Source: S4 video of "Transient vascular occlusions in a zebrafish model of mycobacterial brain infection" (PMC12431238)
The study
The authors inject Mycobacterium marinum (Mm), a fish pathogen related to M. tuberculosis, into the bloodstream (caudal vein) of transparent zebrafish larvae at 3 days post fertilization. They use live confocal imaging to study brain blood vessels early in infection, as a model for the vascular complications of tuberculous meningitis.

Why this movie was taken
It follows the brain vasculature of one anaesthetised, agarose-embedded larva, imaged from immediately after infection. Green: vascular endothelial cells (flk1:GFP); red: red blood cells (gata1a:DsRed); blue: Mm. The genotype is from the related text, not the caption. Single panel. The caption says one image every 5 min for 15 h; the text says 14 h. The small printed clock appears to run from 0 to about 14 h 52 min. At this interval, individual red blood cells cannot be tracked between frames. A scale bar is at lower left, but its label is too small to read surely.

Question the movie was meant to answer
How do the bacteria behave in the brain vessels during the first hours after infection, and what happens to blood flow where they are found?

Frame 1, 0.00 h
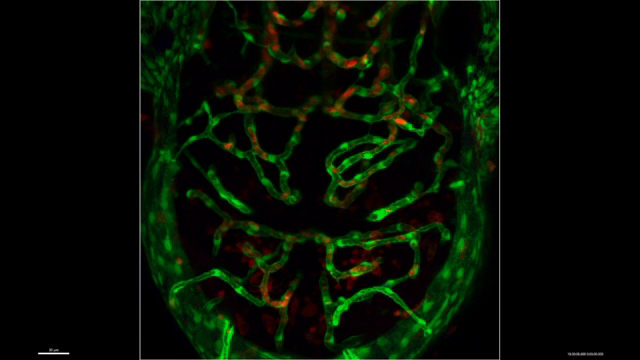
The brain of this larva is fed by a young vascular network, in which a single layer of flk1:GFP endothelial cells forms narrow tubes that join into loops. Many lumens are already open, seen as paired walls with a dark core, and bright swellings along them are probably endothelial cell bodies around their nuclei. Red blood cells normally pass through such capillaries almost in single file, driven by the heartbeat, so gata1a:DsRed inside a lumen shows that blood has access to it.

At the start, DsRed is spread through many of the connected loops, with no obvious long, packed column. This fits a perfused network, although one frame cannot prove flow, and sparsely filled segments need not be blocked. Dim DsRed-channel cells also lie outside the vessels, posteriorly if, as I suspect, this region is hindbrain. Off-target reporter expression or autofluorescence is more likely than bleeding, since the vessel walls look continuous.

Mm has just entered the blood, yet hardly any is evident in the brain vessels, perhaps a speck or two. The experiment asks whether circulating bacteria lodge against endothelium, stay or move on, and whether red cells still get past them. Lasting stasis or emptying of a segment would suggest obstruction.

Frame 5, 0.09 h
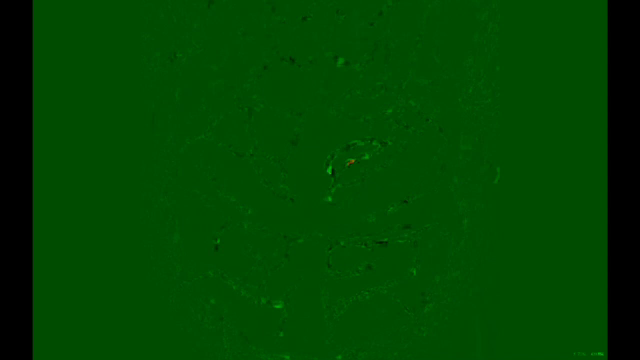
This frame can't tell us what the larva did over its first five minutes or so. The image is a decoding failure, with an even wash over tissue and background alike, so the wash is not a burst of flk1:GFP expression, and the missing DsRed does not mean the vessels emptied of red cells. What survives is a faint residue of differences along the vessel outlines, strongest in the looped capillaries of one hemisphere, with one small DsRed-like patch in a loop. Red cells being replaced by others in those lumens could produce this, but so could slight tissue drift or the faulty decoding itself, so I would not take it as evidence of flow.

The one likely Mm speck at the start, against the endothelium of a posterior capillary, cannot be followed here. Whether it has stuck or been swept on, and whether red cells still pass it, has to wait for intact frames.

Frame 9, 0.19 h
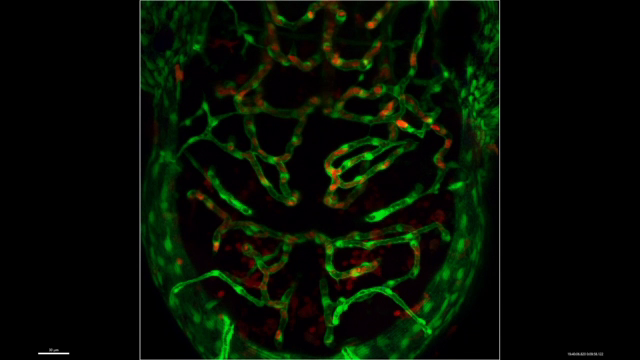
Ten minutes in, this larva's brain network still looks open to blood. DsRed red cells occupy many of the linked loops as short, gap-separated blocks, as expected in capillaries this narrow, and the flk1:GFP walls are continuous. No long segment is packed with red cells. One especially bright red-cell patch lies near a lateral branch point; it could be a slowed cell or a small cluster, but only its persistence would show that.

Some vessels carry little or no DsRed: the arched posterior capillaries and the two blunt-ended, strongly GFP-positive vessels flanking the midline. Because these come in left-right pairs, normal anatomy is likelier than bacterial blockage. They may carry mostly plasma, still be immature, or simply leave the imaged volume at their ends.

A faint Mm-like speck lies at the junction of one posterior arch, possibly the one suspected at the start. If so, it has probably lodged against endothelium, but it is near the detection limit and the network around it has not visibly changed.

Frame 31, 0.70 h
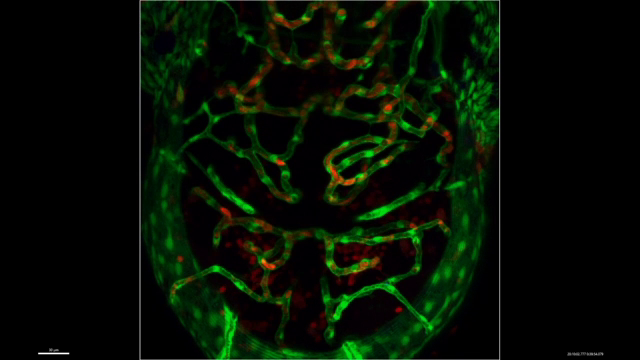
The larva's brain network is still being perfused half an hour later. DsRed in the capillary loops changes arrangement from one time point to the next, while the flk1:GFP walls keep their shape, so red cells are being exchanged. Individual cells cannot be tracked, and neither speed nor direction can be read.

The bright red-cell patch near the lateral branch point was there from the start, lasted nearly half an hour and then cleared by about 0.6 h, so it was probably a slowing or repeated passage rather than a lasting plug. Bright stretches now in a midbrain loop and a posterior loop need the same test of persistence.

The sparsely filled vessels are not all closed: one blunt-ended vessel briefly held a red-cell-like spot, and DsRed now enters one posterior arch. Mostly plasma flow, with occasional red cells, fits better than blockage. Many dim DsRed cells outside the lumens stay put, again arguing against fresh bleeding.

The faint Mm-like spot where a side branch joins the other posterior arch has kept its place at every intact time point since the start. It is dim, but it stands out from endothelium of similar brightness, so a few bacteria have probably lodged there almost as soon as they reached the brain.

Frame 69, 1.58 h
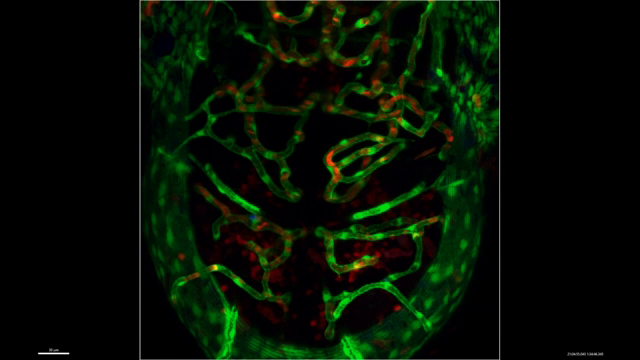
A small cluster of Mm is moving through the brain circulation. A distinct Mm spot, clearer than the earlier doubtful traces, now lies on a posterior capillary just behind one blunt-ended vessel. A fainter Mm signal lay at the midline end of the same capillary at 1.39 h and partway along it at 1.53 h, so one cluster has probably travelled laterally over about ten minutes. Growth cannot explain its arrival, since mycobacteria divide over hours. That is far slower than free-flowing blood, so the bacteria may be sticking to endothelium and letting go, or riding in a phagocyte, although separate arrivals at each place would look similar. DsRed still lies in the capillary on either side, so there is no sign of obstruction.

Elsewhere red cells keep being exchanged. The bright midbrain and posterior stretches cleared, and the midbrain bend has since refilled, which argues against fixed plugs. Red cells recur in one posterior arch, while the other remains sparse, with its faint Mm-like spot still at the branch junction.

The midline connection and a posterior branch have faded, but drift out of the imaged volume explains this better than endothelial regression.

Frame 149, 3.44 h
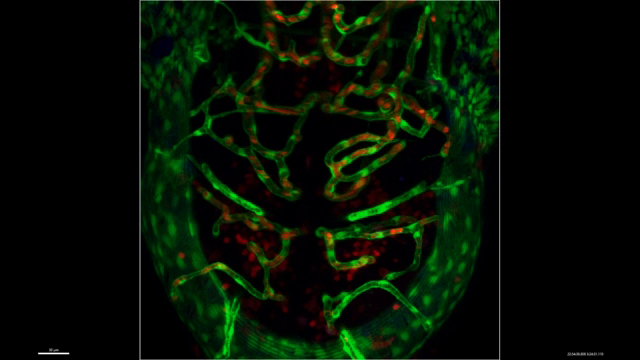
Mm is now showing both passage and lasting retention in the brain vessels. The cluster behind the blunt-ended vessel continued laterally into the neighbouring side branch by 1.8 h and was gone by about 2.05 h. The faint spot that had sat at the posterior arch junction since the start also let go at about 2.4 h, when a similar trace lay further along its side branch and then vanished.

The clearest retention was in an anterior loop. A small Mm spot entered the lower end of a very thin connecting capillary at 2.28 h, crept along it for about half an hour, then sat at its upper junction until 3.39 h; it has only now disappeared. It was present at every time point for just over an hour, so adhesion to endothelium or a tight fit in this narrow lumen is likely, although carriage by an unlabelled phagocyte remains possible. A red cell lay in this connection shortly before the bacteria entered, but none is evident during the stay, so it may have been blocked, or too narrow to carry many. The larger capillaries at both ends kept their red cells.

Elsewhere DsRed persists in the capillaries the Mm visited, and the midbrain bend has emptied and refilled more than once, so red cells are still being exchanged. The endothelial tubes keep their layout, and the sparse posterior arch still carries little DsRed.

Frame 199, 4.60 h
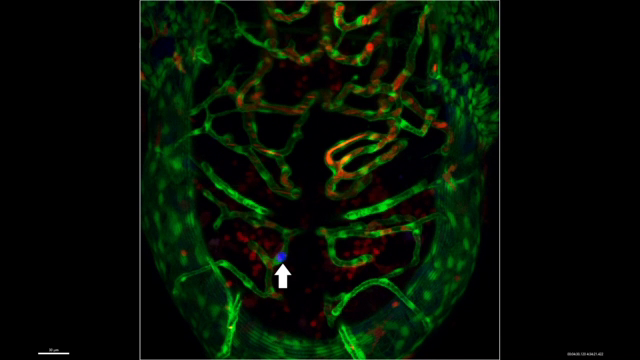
A larger cluster of Mm has now stayed in a brain vessel for about 50 minutes, the second prolonged retention after the small spot in the anterior loop. It appeared near the midline end of a posterior capillary around 3.8 h, entered the descending branch by 3.9 h, and has since crept to just above the Y-junction (arrowed by the authors). It covers only tens of micrometres in this time, whereas blood in zebrafish midbrain vessels moves at roughly half a millimetre per second (PMC3419171), so something is holding it back. It may be repeatedly adhering to and slipping along the endothelium. A phagocyte crawling inside the vessel is less likely, since in other larvae examined some days into infection, Mm in brain vessels was mostly outside myeloid cells (PMC12862661).

A second Mm spot appeared just behind it at 4.14 h, and further spots then lay along the posterior capillary, progressively more lateral until 4.37 h. Those, and others in a large posterior vessel and an anterior loop, were each gone within about 15 minutes, so prolonged retention is not the rule.

DsRed is sparse beside the cluster but persists at the junction and below, so flow may be reduced there, though a block is unproven. A midbrain loop has just acquired a bright, continuous DsRed stretch without visible Mm, possibly packed red cells; only persistence would suggest stasis.

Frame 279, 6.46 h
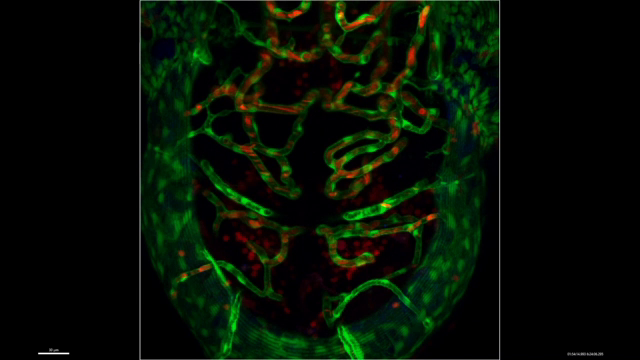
The Mm cluster has let go of this capillary after being held for about an hour and a quarter, and red cells have returned to the segment it occupied. By 4.9 h it had crept into the Y-junction itself and stayed there until 5.02 h. By 5.11 h only a faint trace remained, still just detectable near 5.4 h. A slow creep followed by loss within five minutes suggests that adhesion to endothelium finally gave way to flow, perhaps leaving a few bacteria briefly behind. A phagocyte carrying the cluster out of the imaged volume would look much the same, whereas killing of the bacteria so quickly is less likely.

Red cells already appeared below the junction at 4.9 and 5.0 h with the cluster in place, so the outflow was not shut, and the sparse limb beside it refilled from about 5.3 h. Any hindrance to flow was therefore local and reversible. The flk1:GFP walls there remain continuous, with no obvious lasting damage.

The bright midbrain loop had cleared by 4.7 h, then brightened again near 4.9 h and at 5.7–5.95 h, which argues against stasis. Single Mm spots showed at one time point each in both posterior capillary systems (5.39 and 5.95 h) and in a branch of this loop (6.18 h), with red cells still around the last. A red-cell-like spot also now lies in a blunt-ended vessel, supporting occasional red-cell entry.

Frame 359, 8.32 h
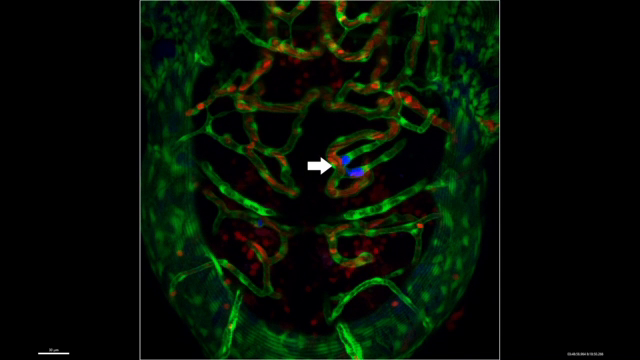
Mm has now lodged at a fork of a midbrain capillary loop, and the two branches beyond it have lost their red cells, the strongest sign of obstruction so far. The loop had first emptied completely at about 7.3–7.45 h with no Mm in view, while neighbouring capillaries stayed filled; a plug upstream of the imaged volume or a local drop in flow could explain that. The lapse was short: red cells were back in the lower bend and lower branch by 7.5–7.6 h.

Mm appeared at the fork at 7.57 h, and at the next time point the loop was almost empty again. From about 7.75 to 7.95 h red cells stood packed in the outer limb right up to the cluster, with none in the branches, as expected at a plug. So the lasting loss followed the visible Mm, although the earlier lapse did not.

The Mm stretched across the fork by 8.0 h, and now forms two masses at the mouths of the inner and lower branches. Division is far too slow for this, so more bacteria arriving or the cluster deforming is likelier. DsRed has returned to the outer limb and lower bend, but hardly to the two branches, suggesting that blood is diverted around the bacteria; plasma may still pass.

A smaller Mm spot in a posterior capillary has stayed about 45 minutes with red cells nearby, so retention does not always stop flow.

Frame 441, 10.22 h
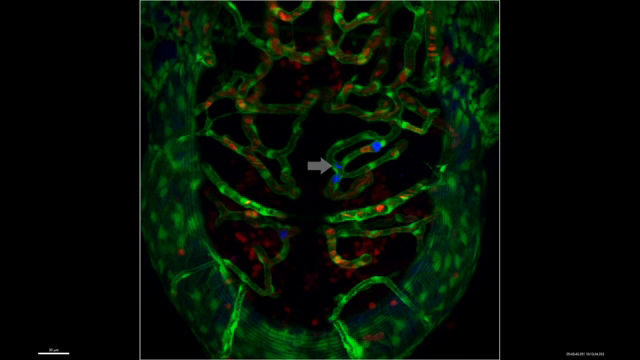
The two Mm masses have travelled from the fork into the emptied midbrain branches, and their fates differ. One crept along the lower branch, moved faster by 8.9 h and was gone by 9.25 h; red cells began to enter its branch at once and were clear there by 9.5–9.8 h, so that obstruction was reversible. The other slowed and has sat near the far end of the inner branch for about an hour. DsRed gathers on its fork side, as expected if flow pushes red cells up against a plug. Plasma may still leak past. Both masses move away from the fork, so flow is probably pushing them against adhesion or a tight fit, though phagocyte carriage remains possible.

At 10.18 h the loop lost its red cells, apart from those held behind this mass, just as a faint Mm trace appeared in the lower bend. Fresh Mm now lies in the stem and at the fork, red cells have returned to the bend behind it, and the outer limb is still empty. This order fits bacteria carried in through the bend and lodging at the fork.

The smaller posterior Mm spot left its place by 8.7 h; larger Mm signal then moved laterally along that capillary until 8.9 h, and another Mm spot now lies at a nearby junction. A further cluster crossed a lateral capillary of the opposite side at 8.6–9.2 h. Several red cells occupy the blunt-ended vessels, so these are clearly open to blood, although diversion from the midbrain loop is only a guess.

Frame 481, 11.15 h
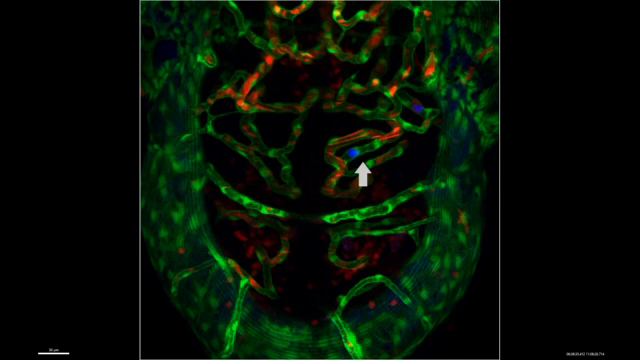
The midbrain loop is going through repeated cycles of plugging and reopening, and red cells take whichever branch is free. At 10.36 h the Mm mass held for about an hour moved out of the far end of the inner branch, the fork spots had gone, and red cells streamed through that branch. Another Mm mass sat at the fork by 10.59 h, passed into the outer limb and was gone by 10.83 h; as it moved along that limb, the limb emptied while red cells filled the inner branch. The next, by 10.97 h, lay in the stem just before the fork: the outer limb and inner branch beyond emptied while red cells gathered brightly in the bend behind it, as expected if one plug cuts off both. The lower branch kept a row of red cells, which may have been stalled or fed from its other end.

This mass has now moved into the inner branch. Red cells stream past into the outer limb, leaving the inner branch nearly empty beyond the plug. The two arrangements mirror each other, which makes diversion around the bacteria the likeliest reading.

A separate Mm cluster, perhaps the mass released at 10.36 h, has moved laterally through anterior capillaries for about 45 minutes, with red cells still nearby. Such slow movement suits slipping adhesion or an unlabelled phagocyte. The posterior cluster moved down its branch, then disappeared.

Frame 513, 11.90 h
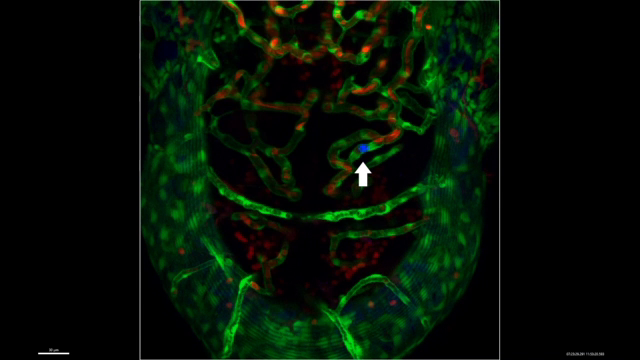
The Mm mass in the inner midbrain branch has changed from creeping to being firmly held. It advanced until about 11.4 h, then stayed almost in place for the next half hour, probably where adhesion or a tight fit balances the push of blood. The branch remains nearly free of red cells on both sides of it, so the obstruction persists, though plasma may still leak past.

More bacteria are visiting the loop beside it. Mm lay at the fork at 11.57 h and again at 11.71–11.76 h. Both times the outer limb was empty, and at the second, red cells stood in the bend behind; both times the limb had refilled once the Mm was gone, by 11.62 and 11.85 h. The first emptying began just before the Mm came into view, perhaps as it approached from upstream. Brief plugging of the one open route fits this well.

The lower branch, which carried DsRed at first, emptied by about 11.45 h and has not refilled, although no Mm is evident in it, so a hidden plug or reduced flow through the whole loop is possible.

The anterior cluster reached a lateral vessel by 11.25 h. A similar signal lay at the lateral margin beside a DsRed-bearing body from 11.34 h and had faded by 11.57 h. Two faint Mm spots appeared briefly in nearby anterior capillaries, so most visits remain short.

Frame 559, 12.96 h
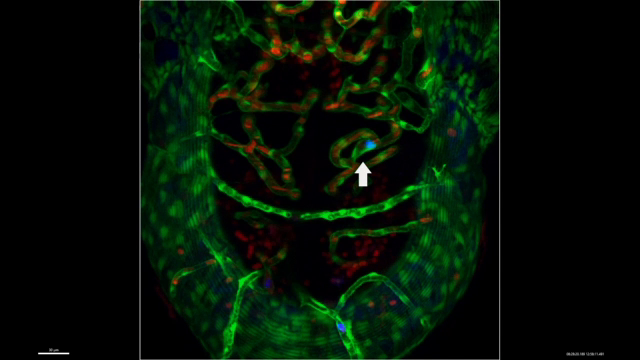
The Mm mass in the inner midbrain branch is still lodged about an hour and a half after it stopped creeping freely, the longest hold of any large cluster so far. It stayed almost still until about 12.7 h, then edged a few micrometres. Its signal increasingly overlaps flk1:GFP, probably because it lies against a bulging endothelial cell body; uptake by endothelium is possible but unresolved.

Its branch remains largely without red cells, while the lower branch regained DsRed by 12.73 h. Since that branch refilled with the mass still in place, blood is probably being diverted around the plug.

A second Mm mass lay in the outer limb near the fork at 12.73 h and had travelled round that limb to lie beside the first by 12.78 h; the limb was empty while it was there. By 12.92 h it was gone and red cells had returned. Passage through the open limb with brief plugging fits, although most of the loop also ran nearly empty at 12.08 h with no second mass visible.

A fainter Mm spot has sat near the fading end of a posterior capillary since 12.69 h. A distinct Mm cluster has just appeared in a large posterior vessel, so bacteria are still circulating or being released from elsewhere.

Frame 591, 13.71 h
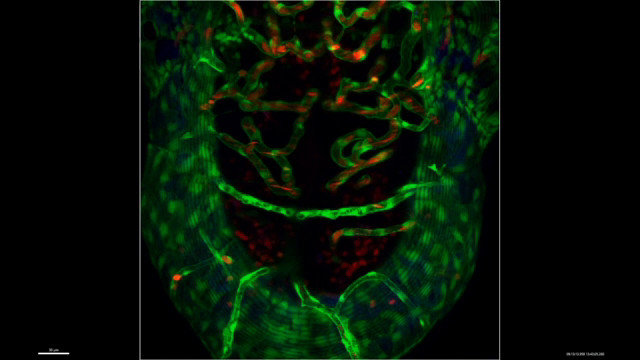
The long-held Mm mass has come loose, after about two hours in the inner midbrain branch. By 13.20 h it had shifted slightly off the GFP-bright endothelial bulge, with red cells gathered beside it on the fork side and the rest of the loop almost empty. By 13.34 h it was gone, leaving at most a faint Mm trace where the inner branch meets the fork, and red cells had returned to the loop. Adhesion or a tight fit probably gave way to blood pressure, though exit inside a phagocyte is possible. Separating from the bulge makes endothelial uptake less likely. The flk1:GFP walls remain continuous, so no lasting damage is evident.

At 13.57 h the loop emptied again with no Mm evident, then refilled by 13.66 h. Red cells were also fewer in the neighbouring brain capillaries at that moment, so a brief lull in the wider circulation is likelier here than a local plug. A single empty time point is therefore weak evidence of obstruction unless Mm, or red cells held up behind it, are also seen.

The cluster in the large posterior vessel was gone by 13.10 h, and red cells later passed there. The fainter spot at the end of the posterior capillary has faded as that capillary leaves view.

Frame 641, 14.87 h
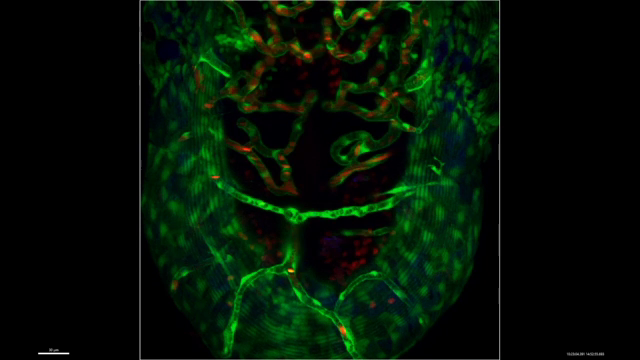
Mm makes one more short visit to the midbrain loop, which ends the recording open to red cells. The loop was well filled at 13.89 h. From about 14.2 h DsRed thinned in the outer limb, but the stem and lower branch stayed supplied and were well filled at 14.41 h. A distinct Mm spot lay at the base of the inner branch, next to the fork, at 14.45–14.50 h, when the outer limb and the vessel beyond were without red cells. By 14.59 h it was gone and red cells were entering the inner branch; by 14.64 h they had reached the vessel beyond. Brief plugging of the inner branch fits, although the outer limb was already sparse before the Mm was seen and remains so.

A bright DsRed stretch in the large posterior vessel also cleared within about 20 minutes.

The two blunt-ended vessels now join at the midline, and a midline vessel runs back from there to paired posterior vessels. This resembles the middle cerebral, dorsal longitudinal and posterior cerebral veins of other larvae (PMC13078597). As the deeper posterior capillaries have faded, the imaged volume has probably drifted dorsally, though some vessel growth cannot be excluded.

Faint branched cells appear briefly outside the vessels; they could be microglia with autofluorescent or ingested material, but their identity is unproven. Over nearly 15 hours, this larva shows repeated, reversible Mm retention, sometimes accompanied by local loss of red cells, without lasting blockage or visible wall damage.

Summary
Blood reaches this larva's brain through narrow, looped endothelial tubes that red cells probably pass nearly in single file, so even a small bacterial clump could hinder them. DsRed patterns kept changing in most loops from the start, as expected with perfusion. A faint Mm-like spot already sat at a posterior branch junction and stayed for about 2.4 h. Distinct clusters followed from about 1.4 h, most leaving within minutes. A small one crept into a thin anterior capillary and was held for just over an hour (2.28–3.39 h); a larger one crept along a posterior capillary for about an hour and a quarter (3.8–5.0 h). From 7.3 h, a midbrain loop that had never emptied before repeatedly lost and regained red cells, with Mm at its fork or in its branches through most of the time from 7.57 to 13.3 h. One mass entered its inner branch at about 11.1 h, stopped creeping at about 11.4 h and was gone by 13.34 h. Another Mm spot visited briefly at 14.45–14.50 h. The flk1:GFP walls showed no obvious damage, although drift through the tissue increasingly changed which vessels were in view.

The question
The movie answers partly. Mm clusters circulate, lodge, creep along capillaries and disappear, sometimes after an hour or more. Flow often seems to fall locally where large clusters lodge. Red cells stood packed behind Mm at the fork at 7.75–7.95 h and in the bend behind a plug at 10.97 h. When Mm passed along the outer limb, red cells filled the inner branch; when Mm moved into the inner branch, they took the outer limb. At 11.57 and 11.71–11.76 h the limb was empty with Mm at the fork and refilled once it had gone. Other clusters had red cells nearby throughout, so retention does not always stop flow. The loop also emptied without visible Mm, locally at 7.3–7.45 h and during a wider lull at 13.57 h, so not every gap is a plug. Five-minute sampling cannot measure flow. The same study's high-speed movies supply that: red cells keep moving in a vessel of an uninfected larva and in a bacteria-free vessel of an infected one, but lie almost still on either side of Mm in an infected vessel.

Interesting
1. The midbrain loop sometimes emptied just before Mm was visible (7.3, 10.18 and 11.48 h), and Mm followed at the fork within about 5–20 minutes. A plug approaching from upstream fits this order, but vessel constriction or unstable flow could also explain it; loop segments in the young zebrafish midbrain can have variable, even two-way flow (PMC3419171). I am fairly sure of the order, not the cause. Fast imaging of deeper volumes with a plasma dye, in infected and mock-injected larvae, would test it.

2. Mm clusters crept over tens of minutes, far slower than free bacteria in flowing blood should move. Slipping adhesion, a tight fit or carriage by phagocytes could account for it. In other larvae imaged days after infection, most Mm in brain vessels was attached to endothelium and outside myeloid cells (PMC12862661), which favours the first two. The slow movement is well supported, its mechanism is not. Labelled macrophages and neutrophils, macrophage depletion, and inert beads of similar size would separate these.

3. The paired blunt-ended vessels near the midline look separate early, nearly meet at 11.90 h and form a continuous transverse vessel by 14.87 h, joined to a midline vessel behind. This resembles the middle cerebral veins and dorsal longitudinal vein of other larvae (PMC13078597). Drift toward the dorsal surface is likelier than sprout fusion, since the deeper posterior capillaries vanish meanwhile. My confidence in fusion is low. Deeper, drift-corrected stacks with an endothelial junction marker, plus uninfected controls, would decide.

